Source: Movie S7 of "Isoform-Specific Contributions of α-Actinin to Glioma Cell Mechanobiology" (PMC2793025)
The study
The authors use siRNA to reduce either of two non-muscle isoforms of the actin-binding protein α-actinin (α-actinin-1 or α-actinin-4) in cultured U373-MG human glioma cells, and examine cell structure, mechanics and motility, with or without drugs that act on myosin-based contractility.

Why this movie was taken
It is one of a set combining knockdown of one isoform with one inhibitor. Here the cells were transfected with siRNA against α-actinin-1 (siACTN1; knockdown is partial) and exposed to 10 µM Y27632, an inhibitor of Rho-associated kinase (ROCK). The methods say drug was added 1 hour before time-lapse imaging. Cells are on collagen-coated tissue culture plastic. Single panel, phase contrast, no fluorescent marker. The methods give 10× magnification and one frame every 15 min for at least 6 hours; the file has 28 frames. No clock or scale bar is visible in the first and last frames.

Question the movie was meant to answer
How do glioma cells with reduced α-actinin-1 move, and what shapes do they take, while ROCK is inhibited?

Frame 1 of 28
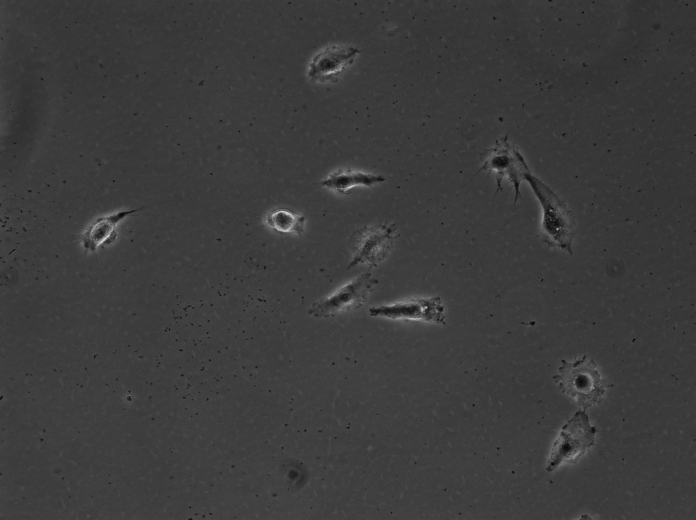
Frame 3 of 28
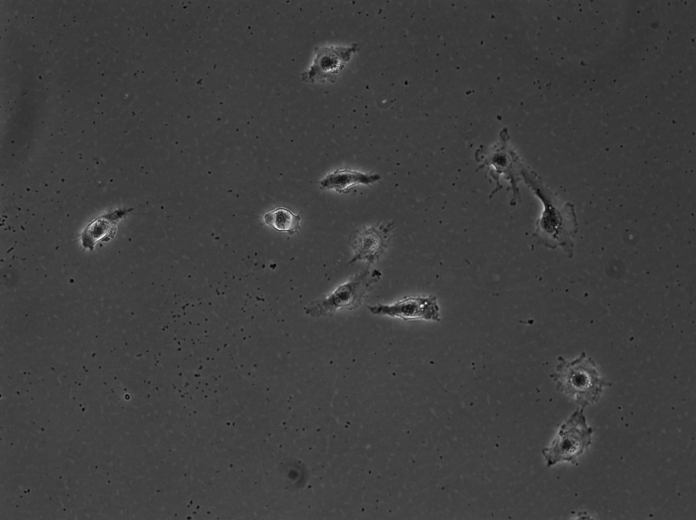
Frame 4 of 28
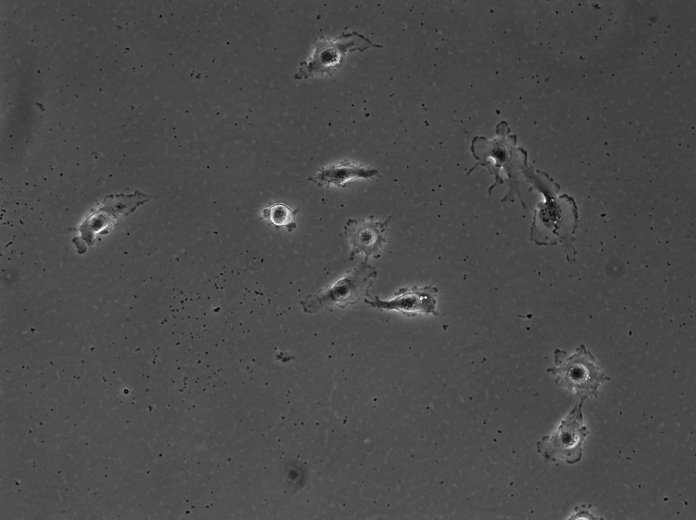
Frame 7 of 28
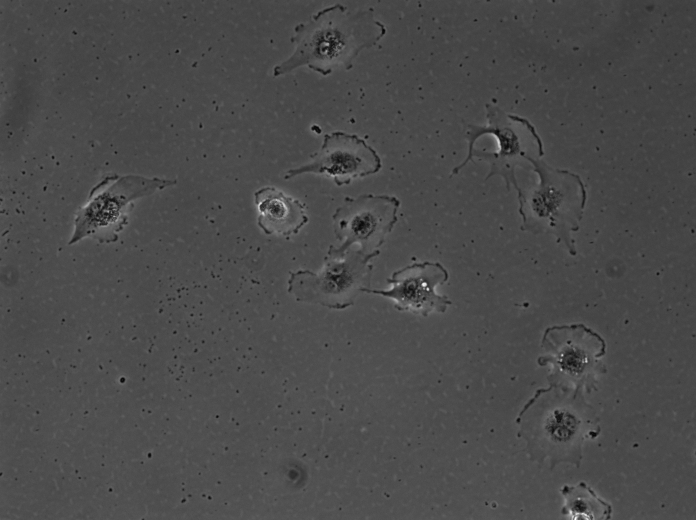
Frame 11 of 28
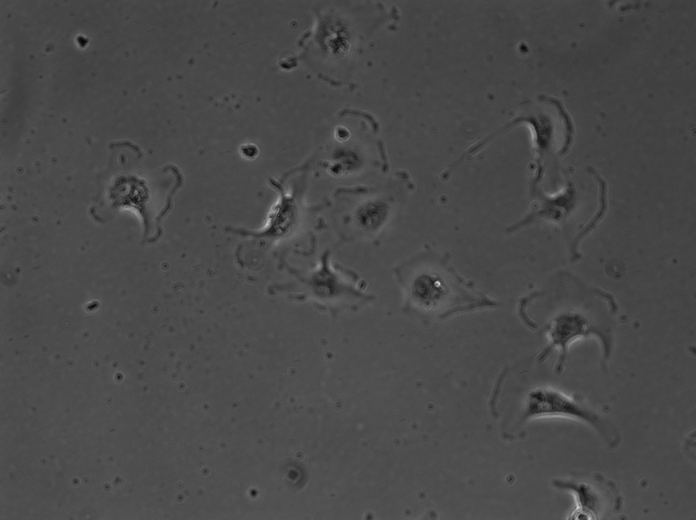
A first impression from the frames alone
One cell is rounded twice: compact at the start, spread and polarized mid-movie, fully round again, then respread. Following this cell through the sheets, the compact haloed cell of frames 1-6 (last to spread, frames 7-8) is the cell that balls up at frames 18-22 and respreads at 23-28. The notes treat these as two stories. Two rounded states about 3-4 h apart (at 15 min per frame) cannot be two ordinary mitoses, and no daughters appear. A cell prone to lose adhesion, or one with a stalled, slipped or failed division, is more likely than a normal cycle. The second respreading also looks slower: a small bright core sits on an already broad disc for about three frames before flattening by frame 28, whereas the first time disc and flattening took about two frames. Identity by continuous tracking is seen; the cause is inference.

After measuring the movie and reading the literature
Twice-compact cell: slow start, then probable mitosis
One glioma cell is compact at the start, spreads, becomes a ball for over an hour and spreads again; the first state is probably slow spreading in a field that starts compact, and the second looks more like an attempt at cell division than a repeated loss of grip, though no division is seen.

The deciding tests are missing: there is no DNA label, and the one visible sign of division, a furrow or two daughters, was not seen in this cell. What follows is a judgement about 1 cell of about 10.

The first reader joined two stories into one cell, and that join is right. The cell can be followed by eye through the blurred frames with no other cell close enough to trade places; a tracker gave small steps but was confined to a small window. The cell is compact in frames 1-6, flat by frame 8, a ball in frames 18-22 and broad by frame 28.

The first state is probably slow spreading. It keeps flat processes, its rounding is not filmed, and the area covered by cells in the field about doubles, which does not happen in the two no-drug movies. Against this, measured roundness and footprint overlap between the two states, and covered area also rises in S5, where many cells start spread. Why the field starts compact is unknown.

The second state looks like mitosis. Two ring-like bodies, possibly nuclei, are seen in frames 8-9 and 14-16 but not in frame 17. One frame later the cell is a ball on fibres, and it stays so for about 75 min. In 3 of 3 comparison cells the same look led to cleavage: two daughters in S5, two in S2, three lobes in the S6/S9 file. Those cells were chosen, so this is not a rate. The S6/S9 cell was also compact at the start; another late cell there was not seen to ball up.

How this division ended is open. The overlapping rings and smaller ball of frames 24-27 fit stacked daughters or a cell that failed to cleave; the diameter ratio cannot decide. In S2, daughters became hard to tell apart one frame after cleaving, so unseen daughters are weak evidence of failure. A bright core on a disc also occurs in a neighbour that had not balled up, so the slow respreading is not special.

The rejection of two ordinary mitoses stands; a failed or stalled division is possible; twice losing adhesion is less likely but not excluded, because fibres and ROCK dependence belong to both kinds of rounding. Cytokinesis failure under ROCK inhibition is known. The source passages and figures opened do not mention this cell.

Separately, Movies S6 and S9, labelled as different treatments, are pixel-identical.

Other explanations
1. Adhesion-prone cell that loses grip twice (the first reader's lead). For: compact twice, overlapping shape numbers, no daughters seen; retraction fibres occur in both detachment and mitotic rounding. Against: rings disappear before rounding; about 1 of 10 cells does it; 3 of 3 look-alikes cleave. Y27632 impairs detachment rounding in HeLa, but the same paper says mitotic rounding also depends on ROCK, so this does not separate them. About 0.15.
2. Normal mitosis with one daughter above the other. For: overlapping rings in frame 24, ball on disc in frames 25-27, diameter ratio 0.75-0.83. Against: 1 non-balling neighbour shows a similar core on a disc; one flat body in frame 28. About 0.4, inside the mitotic 0.8.
3. First compact state is the end of a failed division. For: two small rings right after first spreading. Against: compact field, other apparent two-nucleus cells, a second mitosis within about 3 h would be far too fast. About 0.05.
4. Dying cell. Against: it respreads with an active edge by frame 28. Under 0.03.
5. Identity swap in defocus. Against: continuous by eye, neighbours far away; the tracker is not an independent test. Under 0.05.
6. The rings are vacuoles or nucleoli, not two nuclei. Not excluded, about 0.35; the neighbour's pair is clearer. Their loss in frame 17 could also be rounding or focus hiding them.

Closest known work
Nearest: PMC10185344 (opened, passages): ROCK inhibition gives cytokinesis failure, binucleation, multipolar mitosis and continued cycling. Same: ROCK inhibition, possible two-nucleus cells. Differs: BRCA2-deficient cells, fasudil for days, stained nuclei. What is left as new here: one unlabelled glioma cell with a possible, unproven failed division.
PMC7614879 (opened, passages): mitotic rounding, retraction fibres, respreading and out-of-plane division in MCF10A cells. Differs: Ras, labelled, no actinin.
PMC10165398 (opened, passages): detachment rounding resembles mitotic rounding, leaves fibres and needs ROCK; mitotic rounding needs ROCK too. So fibres and drug do not settle the cause.
PMC2978680 (opened, passages): ACTN4 knockdown fibroblasts proliferate slowly with larger cells and nuclei; cites Mukhina 2007 on alpha-actinin in cytokinesis (not opened). Differs: other isoform, fibroblasts, no ROCK inhibitor.
PMC3208627 and PMC9106588: abstract openings only.

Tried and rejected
Segmentation merged the target with neighbours in frames 7-8, 18, 24 and 26 (8,360-18,565 px); discarded. Automatic detection of bright balls missed most true ones, including frames 18-21 of the target, so no count of mitoses is based on it. Ball diameter as a half-volume test is not decisive; the frame-7 value (12.6 px) was a fragment. Eccentricity and footprint area do not cleanly separate the two compact states, so my first statement that they are clearly different in shape is withdrawn. The tracker was confined to 22 px. Foreground area is sensitive to focus, threshold and entering cells, and also rises in S5. In S2 the two daughters of frame 20 look like one outline in frames 21-22, so a daughter pair can become hard to see even without drug; this weakens any reading of 'no daughters' as failure. No scale bar, so no micrometres. Searches for alpha-actinin-1 cytokinesis in glioma and for a correction found nothing closer.

